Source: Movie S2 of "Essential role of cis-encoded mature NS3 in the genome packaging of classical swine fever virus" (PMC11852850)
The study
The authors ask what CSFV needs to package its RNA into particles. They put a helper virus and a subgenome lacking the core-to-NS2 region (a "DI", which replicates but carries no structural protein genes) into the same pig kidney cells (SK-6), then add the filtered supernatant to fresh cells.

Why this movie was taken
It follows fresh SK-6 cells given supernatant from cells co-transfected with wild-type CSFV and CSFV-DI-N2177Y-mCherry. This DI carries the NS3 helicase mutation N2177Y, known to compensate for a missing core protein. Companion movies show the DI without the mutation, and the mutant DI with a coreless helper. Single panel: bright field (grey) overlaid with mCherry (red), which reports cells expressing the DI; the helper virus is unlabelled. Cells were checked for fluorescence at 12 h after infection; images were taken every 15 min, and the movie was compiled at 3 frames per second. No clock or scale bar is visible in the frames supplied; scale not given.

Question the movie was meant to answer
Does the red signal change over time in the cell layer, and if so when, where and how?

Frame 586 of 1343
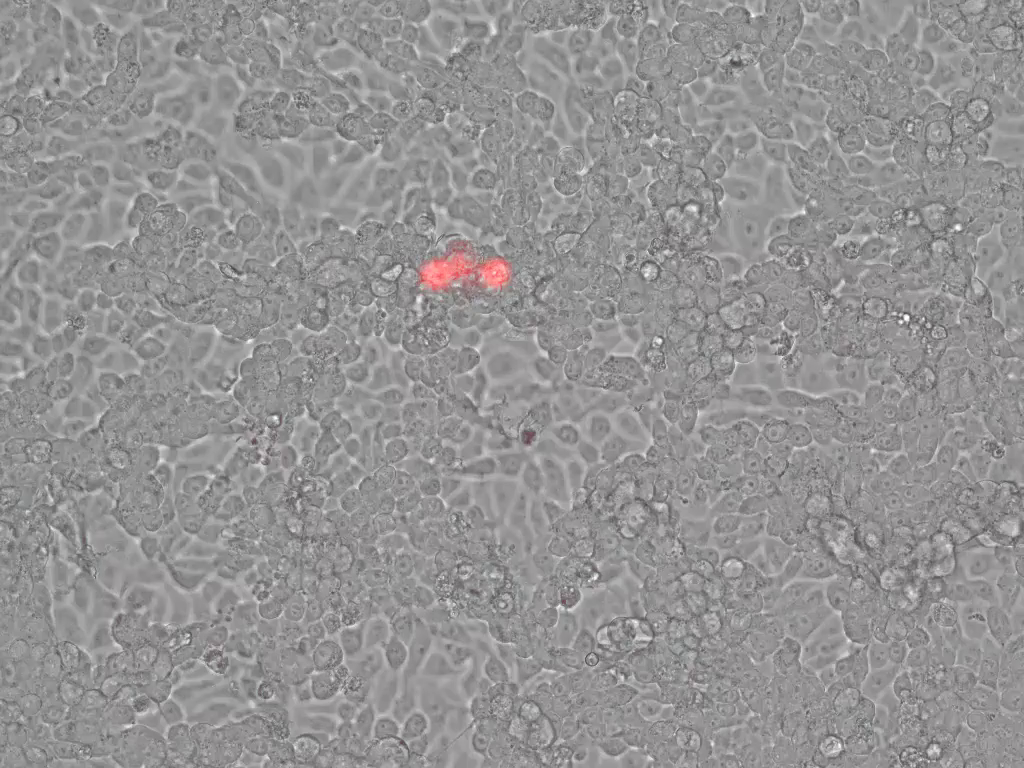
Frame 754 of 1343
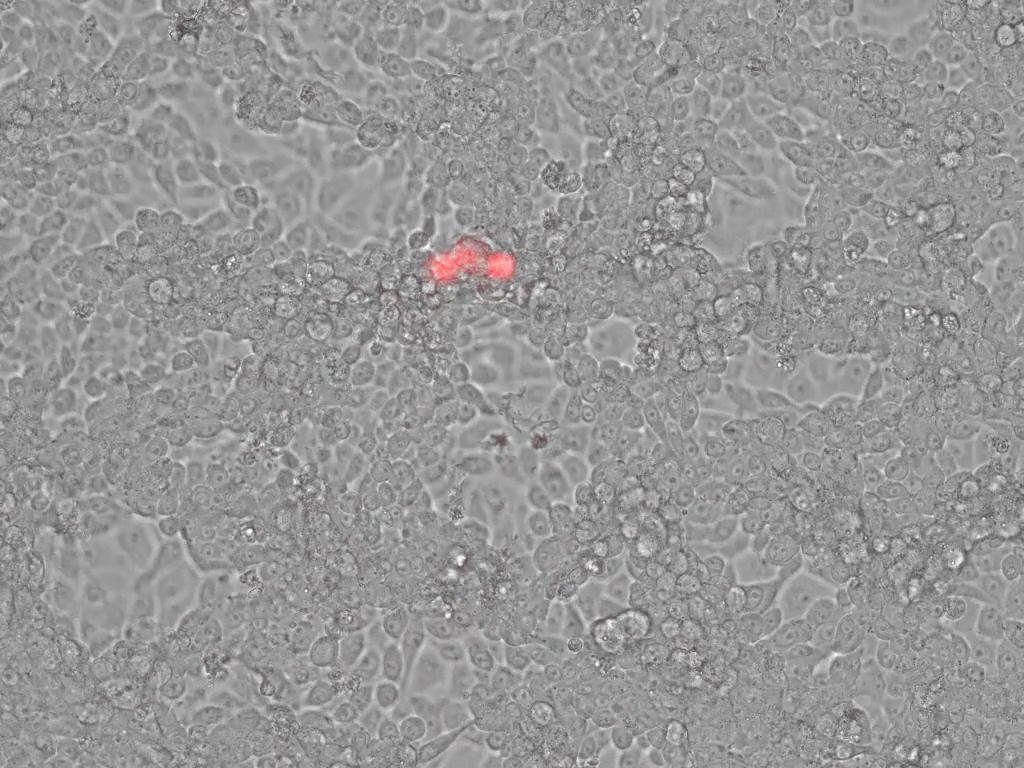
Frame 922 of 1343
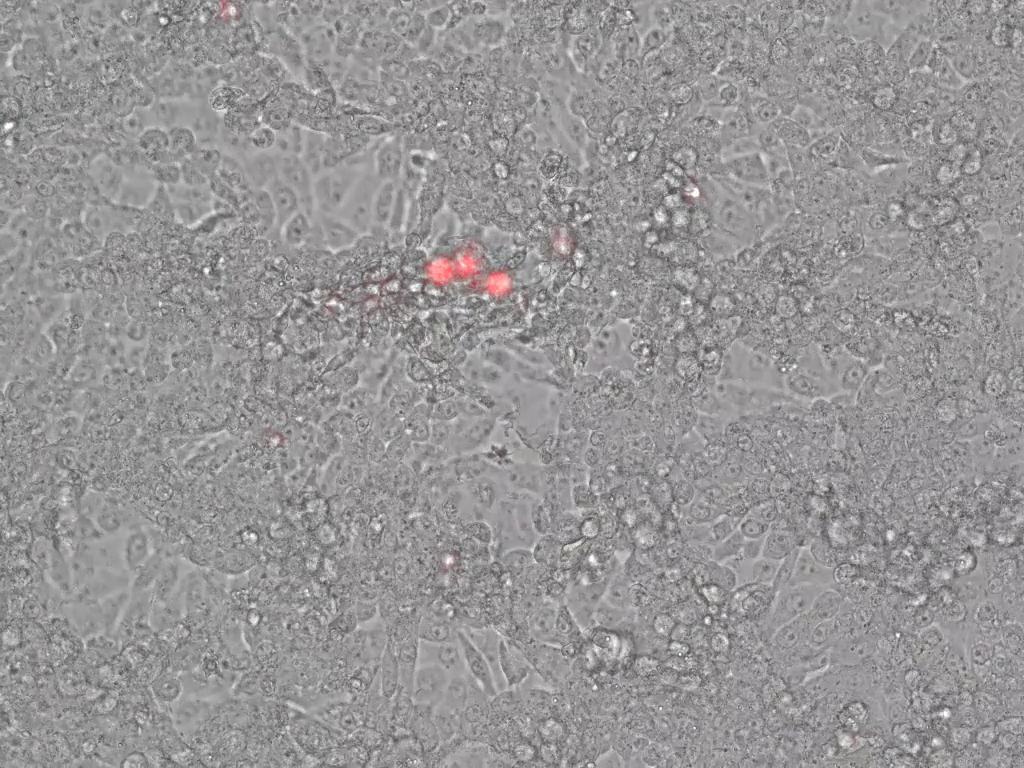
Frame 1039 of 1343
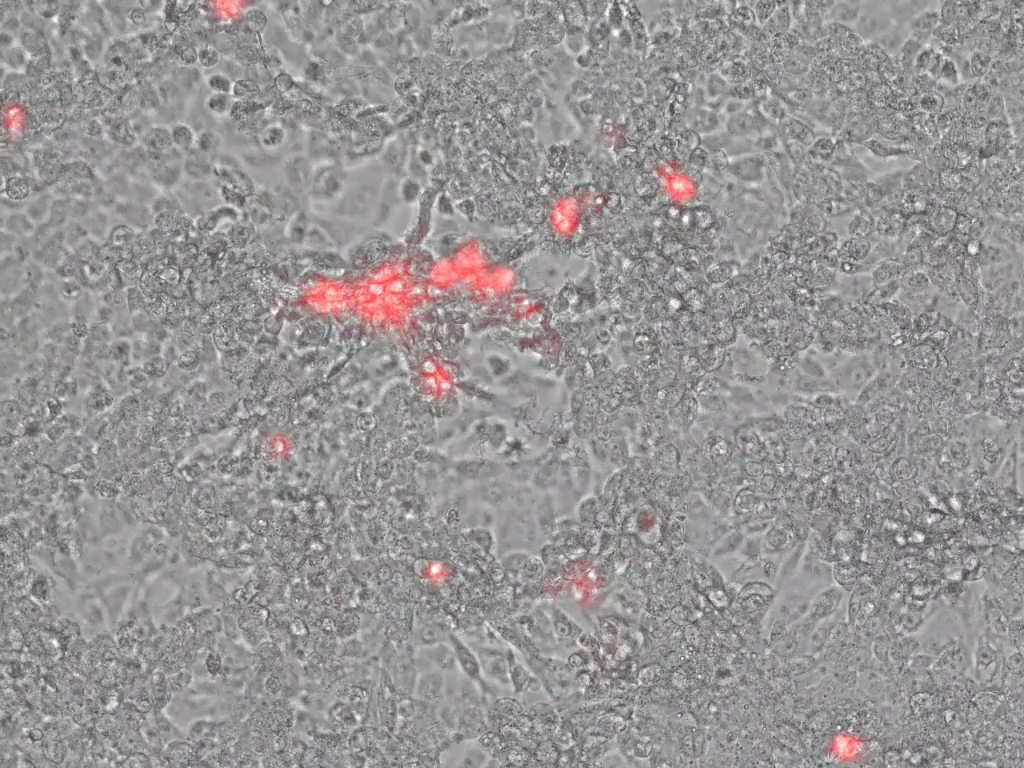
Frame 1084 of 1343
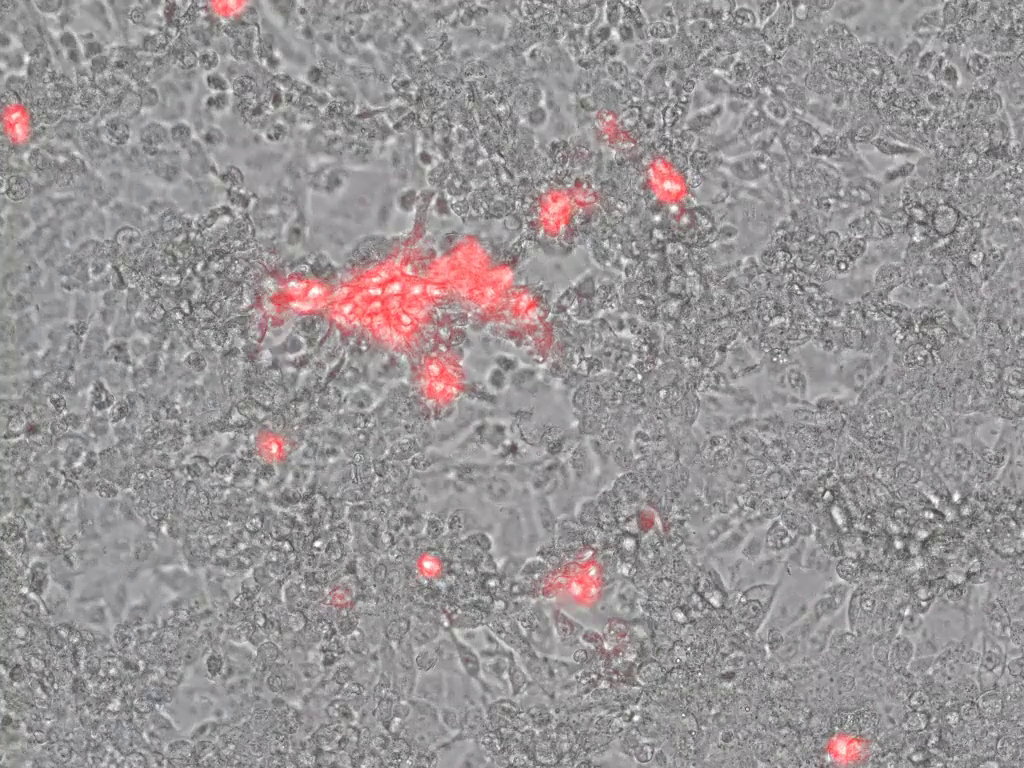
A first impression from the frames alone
Cells beside the founders round up and degenerate hours before they show DI reporter, then become the largest new focus. Seen: by frames 728-767 the band holds small, round, refractile and granular cells without convincing mCherry. Faint streaks appear around 843-922, and the same area is strongly labelled by 1035-1073. Inference: damage may begin at low DI replication, before mCherry is detectable. Alternatively the trio may alter neighbours through secreted factors or helper, or damaged cells may be more permissive. CSFV helper alone is usually noncytopathic, while subgenomes expressing NS3 can be cytopathic (established), but injury so far ahead of reporter is not explained by that alone.

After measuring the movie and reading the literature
Cells pile up before showing viral red reporter
Cells beside the first infected cells gather and round up hours before they visibly glow red, but piles also form elsewhere without glowing, faint red is hidden by the overlay, and several cells glow while still spread, so the movies do not show that damage comes before viral replication.

No mock or helper-only movie, death dye or separate red channel exists, so cause and true reporter absence cannot be tested here.

What is seen: the cells beside the trio change before they turn visibly red. The 161 patches that form the later band were already more textured than 3771 never-red patches at frame 598, and clearly by 706-778, with red at baseline; 24% were plainly red at 958 and all by 1066. At about 18 file frames per hour this is a lead of many hours. Between 586 and 766 cells drifted inward round the band, the strongest of 486 centres, though that centre was chosen after the fact. Tracking suggests the red area formed from nearby cells.

Two parts of the reading weaken. The overlay behaves like a maximum of red and grey, so faint mCherry shows only in dark pixels; there the band was redder than distant cells from about 804-844. The lead shrinks to perhaps 5-6 h. And 'degenerate' is not shown: the cells are round, piled and refractile, but the area then makes abundant reporter.

The companion movies give the tissue pattern in 2 of 2. In S3 a heap grew from about 94 to 364 and became red only at 634-724, but a second heap reached similar texture with only tint-level red, and cells converged on both. In the main movie 63% of the most textured patches near the trio, but 18% far away, ever became red. Heaping is therefore not specific.

Cell by cell the order is mixed. Of 11 S1 spots inspected, about 5 were spread when first red, 3 were rounded or raised, 3 unclear; the S1 founder reddened before rounding. In the main movie two foci were refractile or piled before red. Damage ahead of reporter is thus not a general rule, and in the mutant-DI heaps it is neither shown nor excluded.

The best reading is gathering in an overgrowing layer followed by local spread into the pile, with onset partly hidden by the overlay. That cause is inferred; founders actively building the mound is the main rival.

The paper reports detachment, delay and overgrowth, and for S3 a gap without infected neighbours; the passages read do not mention the heap. Figs 3, 4 and 6 are endpoints. Infection mounds are known for Listeria; in other viruses' live plaques the reporter precedes damage. What is left as new is small: the order heap, then reporter, beside pestivirus founders.

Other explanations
1. Founders act on neighbours (mechanical or secreted), building a mound before spread: about 20%. For: top inward drift at the band, heaps around founders in three movies, Listeria precedent. Against: S3's second, non-red heap converged as strongly; drift round the trio itself was only 87th percentile; band centre chosen post hoc.
2. Low-level DI replication damages cells before mCherry is detectable: about 12%. For: faint red from about 804-844; some foci round first. Against: several S1 and S3 cells red while spread; heaps that never redden. Not excluded in mutant-DI heaps, since main has no clear spread-then-red case.
3. Heaped cells are more permissive or better supplied with helper: about 10%. For: far AUC 0.88. Against: 82% of the most textured far patches never redden; thickness raises both texture and red.
4. Pure display or focus artefact: about 3%. Against: comparison was within the same images; round cells are plain.

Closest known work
Nearest opened: PMC9257086 (passages): Listeria foci in epithelial layers, uninfected neighbours migrate in and squeeze infected cells into mounds from about 16 h. Same: inward gathering and a mound at a focus. Differs: bacteria; there the infected cells are squeezed out, here unlabelled cells heap and later label. PMC11852850 (source, opened, passages): delay, detachment, overgrowth; no heap. PMC8310316 (opened, passages): live plaques; GFP zone largest, then chromatin condensation, then membrane loss, so reporter precedes damage; other viruses. PMC8310069 (opened, passages): mCherry cytopathogenic CSFV in SK-6; passages read are endpoints. PMC10790754 (opened, passages): rotavirus calcium waves prime uninfected neighbours; no rounding. PMC11852777 (search abstract only): measles foci detach as groups. Eight searches found no pestivirus report of gathering before reporter. Left as new: only the order heap, then reporter, beside pestivirus DI founders.

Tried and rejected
Focus or repeated frames as whole cause: rejected (same-image comparison), though focus jumps and global texture rise exist. Replacement from afar: not supported. Strict absence of mCherry: not supported, though the faint red is near the colour-compression floor and the overlay law was measured only in the main movie. Heaping specific to future red cells: rejected. My earlier stronger statement that cells generally redden before rounding: narrowed, because the count is mixed. My earlier statement of no clear inward flow: withdrawn after a check. Not significant: S3 near-heap AUC and S3 frame 298 AUC 0.72, p 0.053; S1 frame 100 AUC 0.53.

